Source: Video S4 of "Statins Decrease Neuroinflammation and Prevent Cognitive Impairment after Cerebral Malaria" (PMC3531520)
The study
The authors infect C57BL/6 mice with Plasmodium berghei ANKA (PbA), a mouse model of cerebral malaria, and test what the statin lovastatin does to brain inflammation, small brain vessels and later memory.

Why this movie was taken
It is one of four intravital movies (uninfected or infected, each with vehicle or lovastatin). This one is the infected, lovastatin-treated mouse (20 mg/kg), labelled "PBA+LOVA" in the frame. Pial venules on the brain surface of a living, anaesthetised mouse are filmed through a cranial window by epifluorescence, on day 6 after infection, 1 h after the drug. Red is rhodamine 6G, injected intravenously to label circulating leukocytes. Single panel. Venular segments of 30-100 µm diameter were chosen for leukocyte analysis and observed for 30 s each; the matching still images are at 200× total magnification. The movie's frame interval and playback speed are not stated, there is no clock or scale bar, and many frames are repeats.

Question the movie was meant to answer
How do labelled leukocytes behave in the venules, and in relation to the vessel wall, in an infected mouse given lovastatin?

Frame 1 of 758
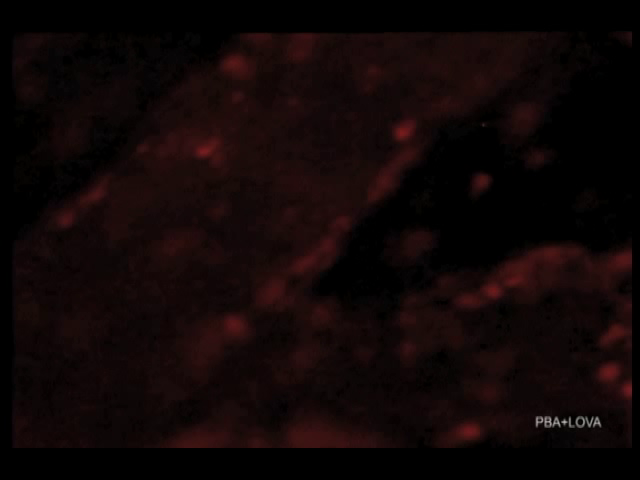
The system is a pial venular junction on the brain of a PbA-infected mouse: a broad venule meets a branch, with a dark wedge of tissue between them. Blood drains through such venules under low shear, so leukocytes pushed toward the wall can be caught by the endothelium. In inflamed venules generally, selectins support brief tethering and rolling, then chemokine-activated integrins bind ICAM-1 and VCAM-1 and hold the cell firmly. In this malaria model, parasite-driven cytokines raise those adhesion molecules, and attached leukocytes can impede flow and injure the barrier. Statins block HMG-CoA reductase, limiting the prenylation of Rho-family GTPases, and can also bind LFA-1 directly; the test is whether lovastatin leaves leukocytes flowing past instead of sticking.

Now, rhodamine 6G, which accumulates in mitochondria, picks out scattered leukocytes, several lying along the venule margins and near the junction, while much of the lumen holds only a diffuse glow. The wall is therefore not packed with cells. Elongated signal along the margin could be blurred leukocytes or dye taken up by endothelium. Spots within the wedge probably lie in small vessels or outside the venule. One frame cannot separate adherent cells from rolling or passing ones; that depends on which stay put.

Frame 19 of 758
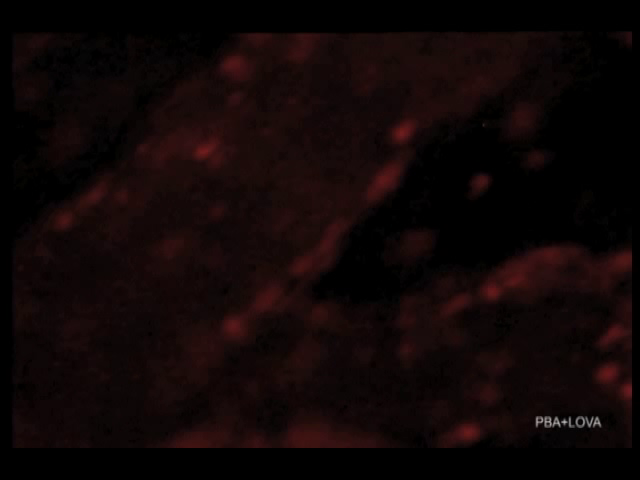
Some leukocytes hold against the venular wall while others already slide along it toward the junction. The bright cell at the upper end of the wedge margin, the one near the junction and those along the opposite wall keep their places, as would be expected if integrins were gripping endothelial ligands against flow. The images up to frame 10 are essentially repeats, so this is really one step between two moments. Its duration is unknown, so these cells are only candidates for firm adhesion, which is usually scored over about 30 s.

In the branch, an elongated leukocyte that lay on the junction side of a held cell slips farther along the wedge-side wall, away from that cell. Along the broad venule's margin, the elongated signal below the upper stationary cell shifts toward the junction and gathers into a brighter patch. The tissue hardly moves, so both are probably leukocytes rolling on transient selectin tethers, and endothelial dye uptake cannot be the sole source of the margin signal. A faint spot also appears beside the opposite wall. Lovastatin has therefore not cleared every wall-associated cell here.

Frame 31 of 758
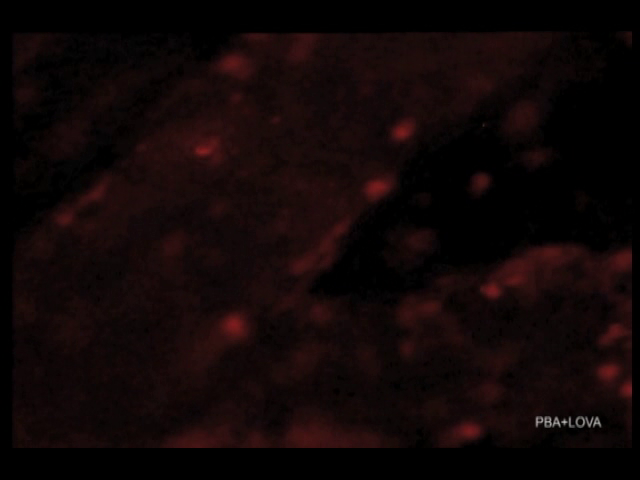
Leukocytes are probably rolling slowly along both sides of the wedge, toward its tip, while their neighbours stay anchored. Along the broad venule's margin, the elongated patch below the upper stationary cell shifts slightly toward the junction and condenses into a compact, bright spot. It now looks like a single leukocyte, slowing or settling on the endothelium. In the branch, a streak on the wedge-side wall becomes a rounder spot nearer the junction, then dims and spreads a little farther on. Movement toward the tip on both sides would fit two venules draining together, though the steps are few.

The streak beside the junction cell disappears as that cell brightens, so a neighbour may have slid over it or detached into the flow; refocusing could also contribute. The upper cell, junction cell and brightest opposite-wall cell still hold their places, which strengthens the case for adhesion. The thin signal remaining along the wedge margin keeps endothelial dye uptake possible there.

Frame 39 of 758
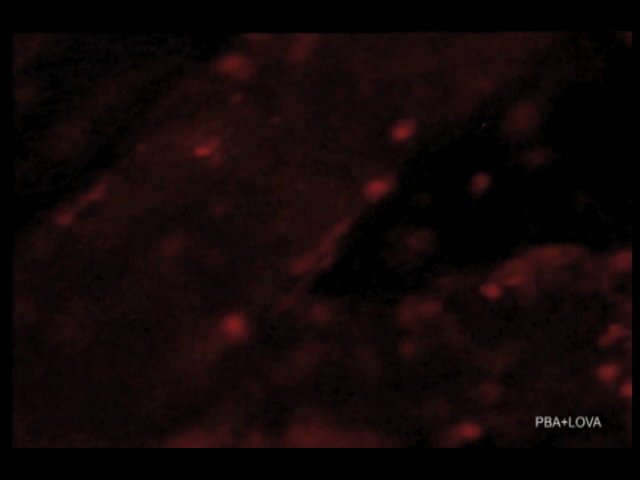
The leukocytes did not visibly change position over this interval. The upper cell, the junction cell and the brightest opposite-wall cell hold their places, and the newly compact cell below the upper one also stays put. That would fit a rolling leukocyte that has arrested. However, the faint luminal signal and the spots within the wedge are just as still, and the small differences in brightness are no more than flicker. These images may therefore be near-repeats of one moment, so they add little evidence for firm adhesion and cannot show whether rolling toward the wedge tip continued.

The thin signal along the wedge margin also keeps its shape, so endothelial dye uptake or a flattened leukocyte both remain possible. No leukocyte is seen crossing the lumen, but this does not mean flow has stopped: free-flowing cells could be too fast to register, and a repeated image would show none moving.

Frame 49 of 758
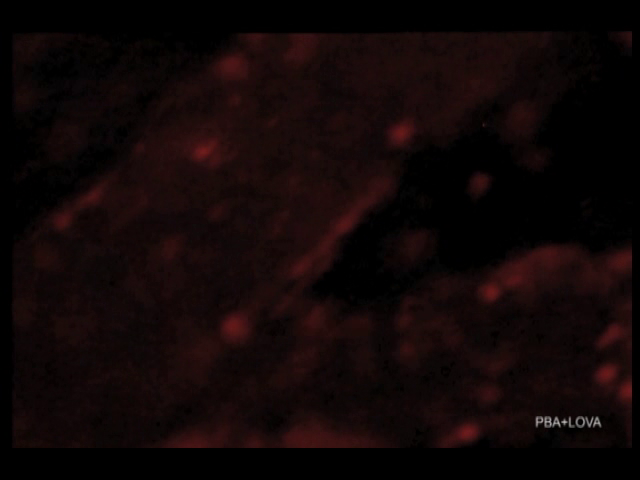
The compact leukocyte below the upper stationary cell probably keeps rolling along the endothelium toward the wedge tip, so my earlier suggestion that it had arrested looks wrong. It first stretches along the wall toward the tip. It then disappears as a compact spot, leaving a nearly continuous streak that is brightest farther down the margin. This would fit selectin bonds forming and breaking without integrins securing a hold. The cell could also have detached, leaving the streak from neighbouring leukocytes or dye-labelled endothelium.

In the branch, a faint spot appears nearer the junction as the one upstream dims, then blurs away, adding support for flow from both venules toward the tip. Changes come in two steps separated by near-repeats, so no speed can be given.

The upper cell, junction cell and brightest opposite-wall cell hold through both steps, supporting firm adhesion. Under lovastatin, then, this vessel appears to contain both anchored and mobile leukocytes; without the untreated movie, the drug's contribution is unknown.

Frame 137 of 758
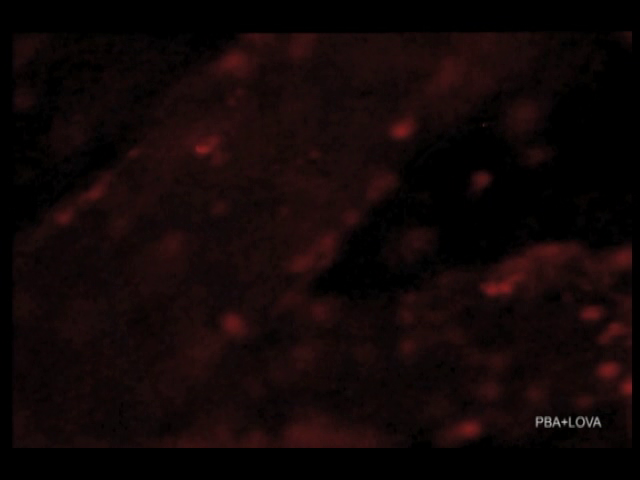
Leukocytes are now clearly rolling along the branch endothelium while neighbours stay anchored. One appears on the wedge-side wall, well upstream of a stationary cell, and advances stepwise toward the junction until the two form a single elongated signal. It covers only a short distance per step, much slower than free flow would carry it, which fits selectin bonds forming and breaking. Whether it stops there, perhaps slowed by contact with the held cell, or rolls past cannot yet be told. Farther out in the branch, another leukocyte emerges from beside a held cell and separates toward the junction, having rolled past it or let go.

In the broad venule, a patch comes and goes just below the upper stationary cell, probably from successive rolling leukocytes, though focus also changes. The upper, junction and opposite-wall cells persist, shifting only with the whole field, so firm adhesion remains likely. Under lovastatin, rolling and adhesion therefore coexist here.

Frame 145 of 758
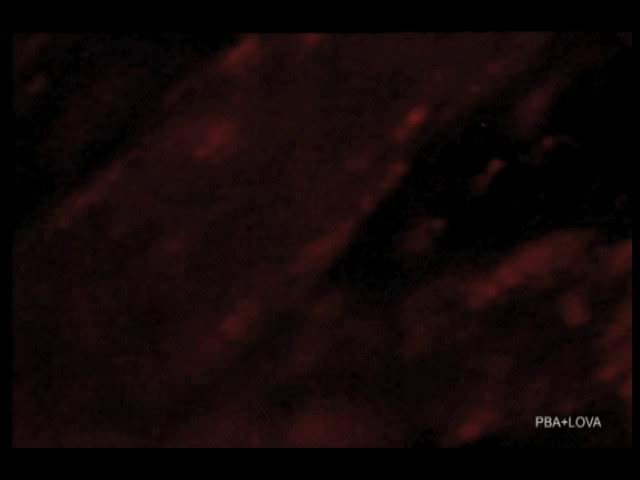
The brain surface itself is moving here, probably displaced by a breath or an arterial pulse, so most of this change is not leukocyte behaviour. The upper cell, the junction cell, the opposite-wall cells and even the spots within the wedge all smear along the same diagonal, and the wedge tip shifts with them. Rolling would move only cells inside the venules, and only along their own walls. The anchored cells travel with the vessel wall and none visibly comes free, which is compatible with continued firm adhesion, though the blur makes this a weak test.

One leukocyte farther out in the branch may be an exception: its signal lies nearer the junction, against the general shift, as continued rolling would predict. Whether the leukocyte that reached its held neighbour on the wedge-side wall stopped or passed is hidden by the smear. Because this smear runs nearly parallel to the broad venule's wall, the brief stretching I earlier read as rolling there could partly have been tissue motion.

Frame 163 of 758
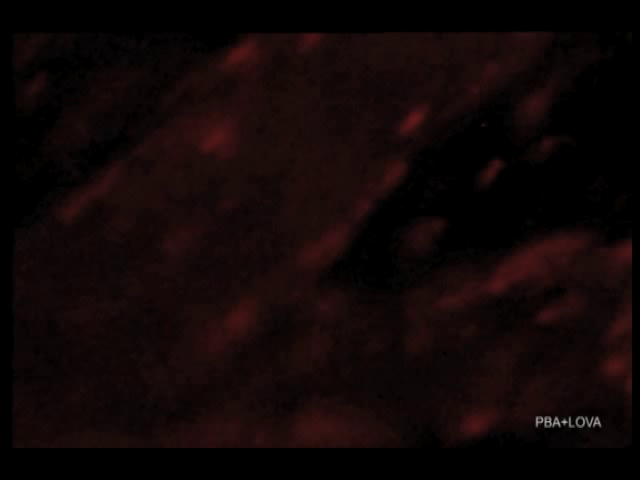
A leukocyte in the branch has probably rolled past its held neighbour instead of stopping against it. The brain surface is still displaced by the breath or pulse: the upper, junction, opposite-wall and held branch cells and the wedge tip all lie shifted by roughly half a cell diameter or more along the same diagonal, and cells remain smeared. Against that shift, a faint streak along the wedge-side wall now reaches beyond the held cell toward the junction. Tissue motion would have carried it the other way, so this is better explained by a leukocyte moving along the endothelium, with selectin bonds releasing about as fast as they form. Its stretched shape is weak evidence by itself, because everything is stretched. Farther out, another leukocyte has also moved toward the junction, against the tissue shift, which supports the earlier reading of rolling there.

The anchored cells keep their positions relative to one another, as would be expected if integrins hold them to a wall that moves as a whole. The patch below the upper cell is too smeared to follow. All of this happens in one step between repeated images, so no rolling speed can be given.

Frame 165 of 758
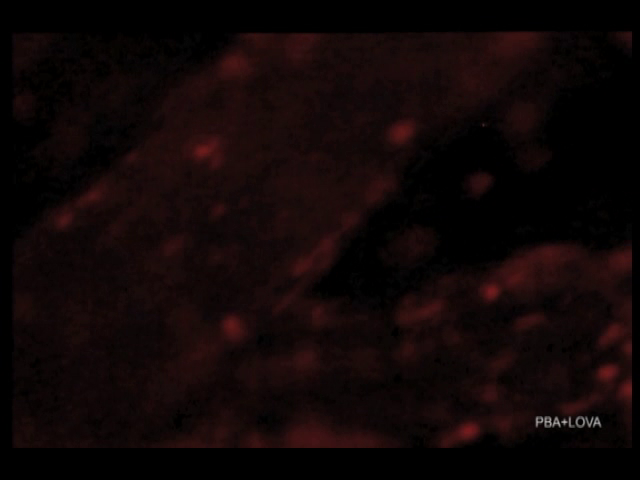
At least one leukocyte in the branch now appears to have rolled clear of its held neighbour, supporting the earlier reading. The whole brain surface swings back along the diagonal and comes almost to its former position, carrying the upper, junction, opposite-wall and held branch cells and the spots within the wedge by similar amounts. The cells become compact again and have returned to the same places on the wall, so the movement has not dislodged them, as durable integrin bonds would predict.

Measured against the held branch cell, the streak that lay beyond it moves farther toward the junction and separates completely. Another leukocyte farther out also advances toward the junction beyond what the tissue movement explains. Selectin tethers breaking and re-forming would account for these short advances.

Two distinct leukocytes resolve from one streak on the opposite wall, and more appear in the branch. Sharper focus and the end of the smear probably reveal many of these, so they do not show new recruitment. Under lovastatin, the branch still carries numerous wall-interacting leukocytes.

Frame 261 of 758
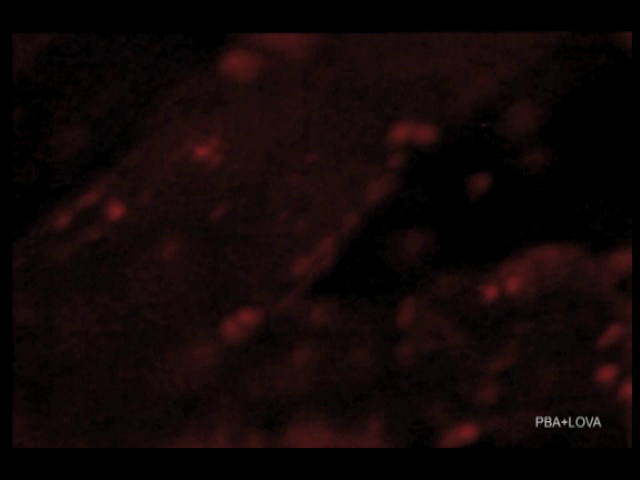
Leukocytes are rolling along the broad venule's walls as well as in the branch, passing or meeting neighbours that stay anchored. On the opposite wall, one emerges just downstream of the brightest held cell, then advances along the margin in successive steps until it nears the two cells farther down. This covers several cell diameters while the tissue hardly shifts, making it the firmest evidence yet for rolling in this vessel.

New partners now sit against the upper cell, the junction cell and the held cell in the branch, each on the upstream side. The upper cell's partner probably came from a blurred leukocyte seen farther up the wall. They may be rolling past, or slowed by contact: in other inflamed venules, adherent leukocytes can capture followers through L-selectin and PSGL-1. One view cannot show whether any will stay.

The original cells hold throughout, as integrin-mediated arrest would predict. Lovastatin has therefore abolished neither rolling nor adhesion here.

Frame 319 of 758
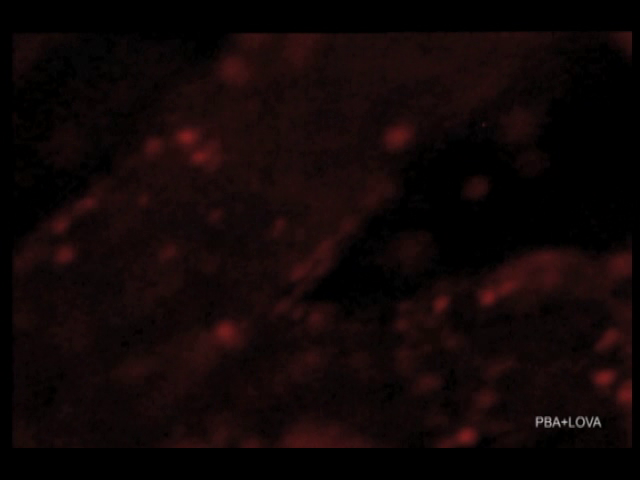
Rolling leukocytes mostly move on after meeting held neighbours, but one that passes such a cell in the branch then slows and settles. The partner merges with the held branch cell and emerges on its junction side. It then advances in ever shorter steps, from more than half a cell diameter to a small fraction of one, and becomes compact and brighter. It stops only a few cell diameters beyond its neighbour. This is how selectin rolling would give way to integrin-mediated arrest, making it the best candidate so far for new adhesion; a longer hold is needed to call it firm.

On the broad venule's opposite wall, the rolling cell passes the two cells farther down on their luminal side. Two more leukocytes arrive upstream, and one slips around the brightest held cell while the other follows the wall beside it. Along the wedge margin, a patch below the upper cell travels toward the tip as a streak. A leukocyte then reaches the junction cell and is no longer distinct from it, having probably rolled past, detached or overlapped it. The upper cell has also lost its partner.

The older held cells outlast this traffic. Contact with them seldom captures a visitor for long, yet lovastatin has not prevented at least one leukocyte from slowing to a near stop on the endothelium.

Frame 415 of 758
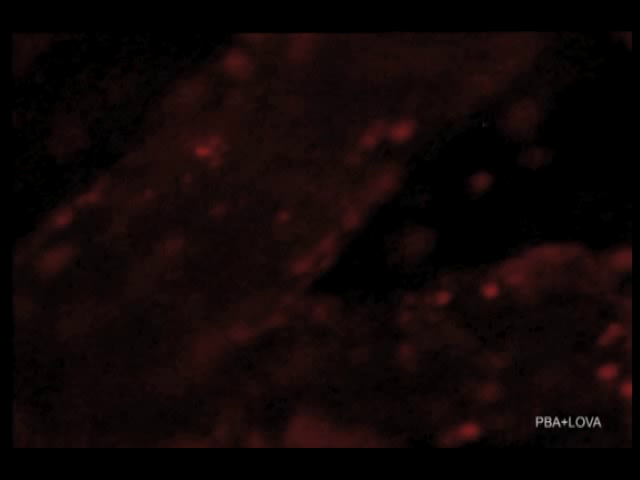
Leukocytes keep streaming past the held cells on both sides, and in this traffic the junction cell loses its hold. Its position had been steady, but it now creeps downstream by about one cell diameter, dims, and is replaced by faint streaks. The opposite-wall held cell briefly blurs and then returns sharp in its old place, so defocus alone is unlikely. Slow creep followed by release suggests that its integrin bonds yielded under shear; it could also have begun to crawl, which integrins support in other venules. In the branch, further leukocytes roll past the held cell and along the wall around the wedge tip, reaching the junction while the cell is slipping, so collisions may have helped. Lovastatin weakening LFA-1 would fit, but the movie reports no molecule, and spontaneous release also occurs in inflamed venules.

The leukocyte that settled beyond the held branch cell stays exactly where it stopped while others pass it, which strengthens the case for a new arrest.

On the opposite wall, two leukocytes roll as a small convoy, passing the two cells farther down on their luminal side and leaving them in place. A new leukocyte appears just downstream of the upper cell. Wall contacts keep turning over, with one hold lost and one apparently gained.

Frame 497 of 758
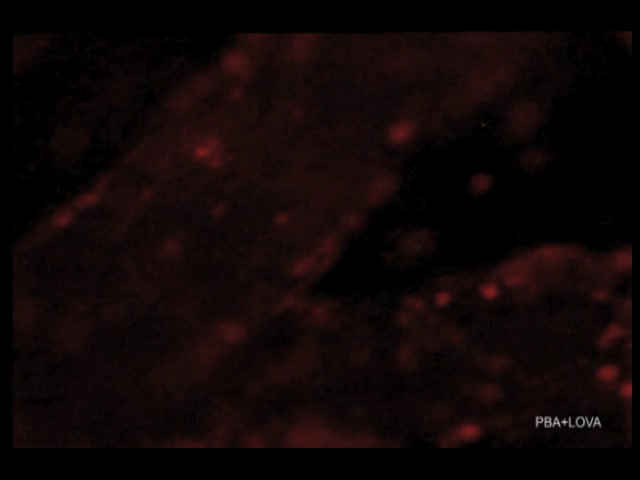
The leukocyte that appeared just downstream of the upper cell was only visiting: it rolls away while the upper cell holds. It separates and moves down the broad venule in short steps, slightly to the luminal side of the wedge margin. A bright, elongated leukocyte then lies beyond the wedge tip, creeps onward and becomes a dim spot near the junction. If this is the same cell, it skipped ahead, perhaps as its tethers broke and re-formed, then slowed; it could instead be another leukocyte from the wedge margin, which brightened just beforehand. The dim spot may mark a new wall contact near where the junction cell was lost, but that is not yet arrest.

On the opposite wall, the convoy cell moves out of view. Another leukocyte reaches the two cells farther down, brightens the upper one as it overlaps it, slides between them and is gone, leaving both in place. Several small spots that appear luminal also stay put, so they probably adhere to the vessel's near or far wall.

In the branch, the older held cell and the one that settled beyond it both remain bright and fixed. The latter now behaves like any firmly adherent leukocyte. After lovastatin, the wall therefore still supports new adhesion as well as transient rolling.

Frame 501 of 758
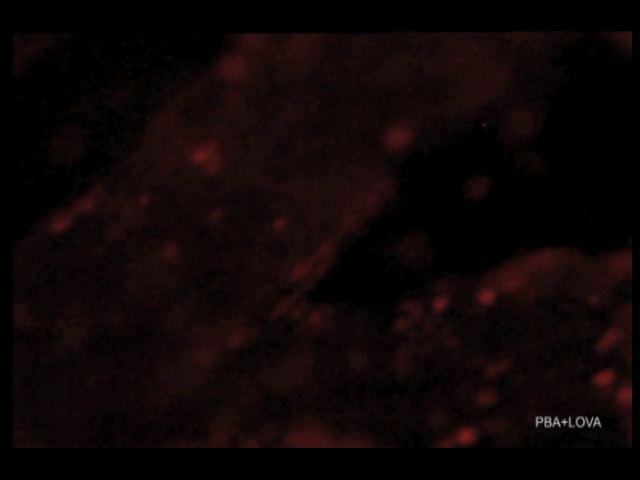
The brain surface is shifting again, probably with a breath or an arterial pulse, and the anchored leukocytes ride along with the vessel wall. The upper cell, the opposite-wall cells, the main held cells in the branch and even a spot within the wedge all move by nearly the same small amount, so this is not rolling. The small spots in the broad venule's lumen move with them, which strengthens the reading that they are attached to its near or far wall.

Focus changes too: the upper cell blurs while leukocytes deeper in the branch sharpen, so their clearer outlines are not new recruitment. The dim leukocyte near the junction departs from the shared motion, but not clearly downstream. It may be loosely held or a different cell coming into focus, so arrest there remains unproven. The sharper thin streaks along the wedge margin still fit flattened leukocytes or dye-labelled endothelium.

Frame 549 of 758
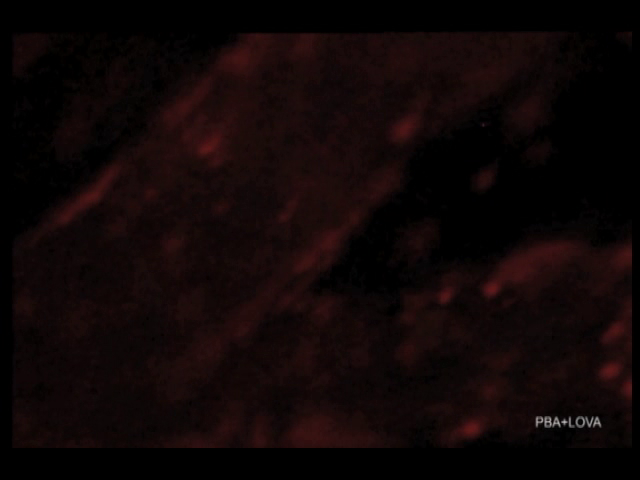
Leukocytes keep rolling along both venules while the main adherent population holds. In the branch, a small leukocyte well upstream of a held cell advances stepwise toward the junction, with another apparently following, and a faint one now lies just beside the held cell, probably the first arrival. Below the upper cell, a streak then a spot appears on the luminal side of the wedge margin and merges into the margin signal, as a rolling leukocyte would.

On the opposite wall, a leukocyte seems to approach the two cells farther down from upstream. The continuous streak there now probably combines it with their blur, because breathing or a pulse is again smearing the whole brain surface diagonally, so this is not evidence of spreading.

The upper, brightest opposite-wall and main branch cells move only with the tissue, consistent with durable integrin bonds. The dim leukocyte near the junction fades before the largest shift and is no longer distinct, so it probably let go or lost focus; it gives no support for new arrest.

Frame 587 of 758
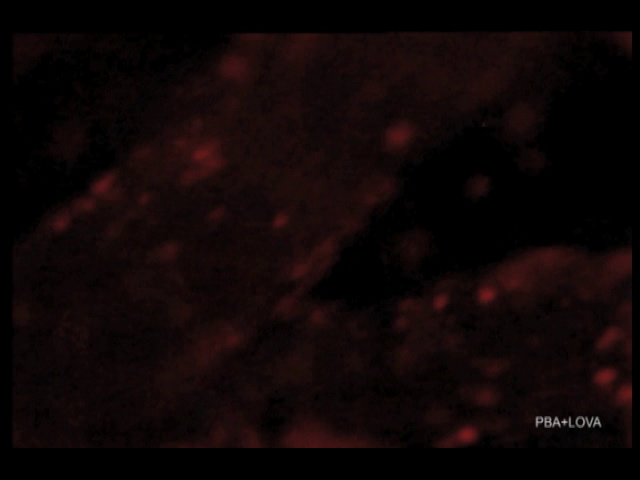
Leukocytes keep rolling along the broad venule's opposite wall, while those already attached stay put. As the tissue smear eases, one leukocyte becomes visible on the wall beside the brightest held cell. It moves downstream in steps, briefly stretched along the endothelium, and ends as a compact spot just upstream of the two cells farther down. The held cells shift only slightly, with the tissue, so this is real rolling, consistent with selectin tethers. The streak there resolves into separate cells, supporting the earlier reading that it was blur plus a visitor, and a faint signal farther downstream may be that visitor leaving. Another leukocyte appears on the upstream side of the brightest held cell, then merges with its signal, probably slipping around it.

Beyond the wedge tip, streaks come and go, as successive rolling cells would. The dim spot just beside the tip regains its clarity, but it is an old resident of that place returning to focus, so it is not new arrest. By contrast, the leukocyte that stopped beyond the held branch cell still sits there beside its older neighbour, through both the blur and the passing traffic. The luminal spots persist too, so adhesion under lovastatin, old and newly gained, remains durable.

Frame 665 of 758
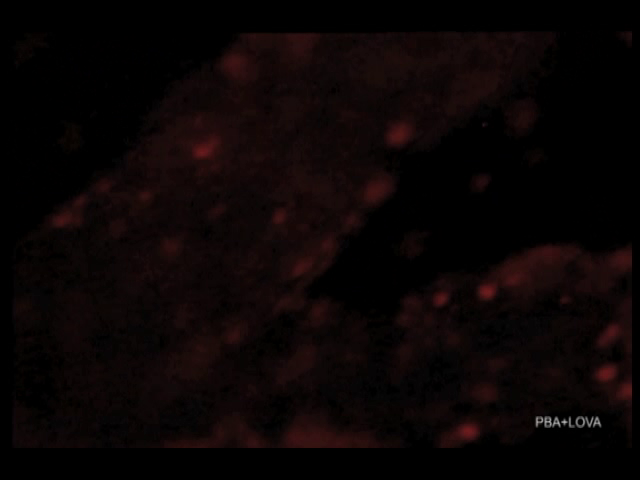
Rolling leukocytes still pass anchored neighbours, and one long-held cell has probably been lost. On the opposite wall, the compact leukocyte stretches and runs into the two cells farther down; one leukocyte then leaves downstream. The upper cell of that pair, in place since the start, drops to about half its earlier signal and does not recover, while its neighbour a short way along the same wall stays as bright, so defocus is an unlikely cause. The arriving leukocyte may have pushed past it or loosened its integrin bonds, though overlap hides which cell went. The brightest held cell loses its companions but stays.

In the branch, a leukocyte emerges on the junction side of the held cells and brightens. It moves stepwise along the wedge-side wall to the dim spot beside the tip, overlaps it and is lost, leaving that spot in place. It probably rolled on or detached. The held branch cell and the one that arrested beyond it remain fixed.

A luminal spot appears and vanishes, probably a brief contact with the near or far wall. A small spot upstream of the held branch cells strengthens and stays put, a candidate for new adhesion, though its small size would also fit a platelet, which rhodamine 6G also labels. The cell sharpening below the upper cell may partly reflect focus. After lovastatin, holds are both durable and reversible.

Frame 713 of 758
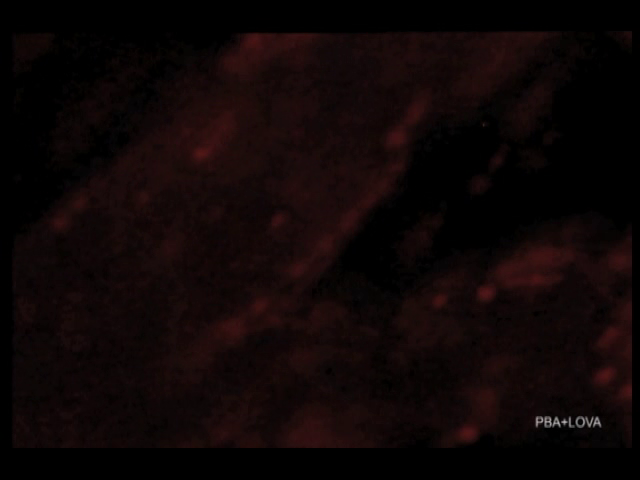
Leukocytes keep rolling toward the junction along both sides of the wedge. On the broad venule's margin, a patch brightens just above the tip, then streaks extend past the tip and lie farther downstream, as one or more cells on transient selectin tethers would. In the branch, another leukocyte appears as a small streak upstream of the held cell and moves along the wall toward it.

The last part of the change is partly brain motion: the upper cell, the brightest opposite-wall cell and spots within the wedge all gain tails along the same diagonal, so the long final streaks overstate rolling. The wide patch below the upper cell stretches, regathers, then is lost in a thin margin line, so it was probably a loosely held visitor or a defocused cell.

The small spot I proposed as new adhesion in the branch fades before this smear, so that now looks doubtful. The main held cells and the brighter luminal cell remain, so durable adhesion persists under lovastatin.

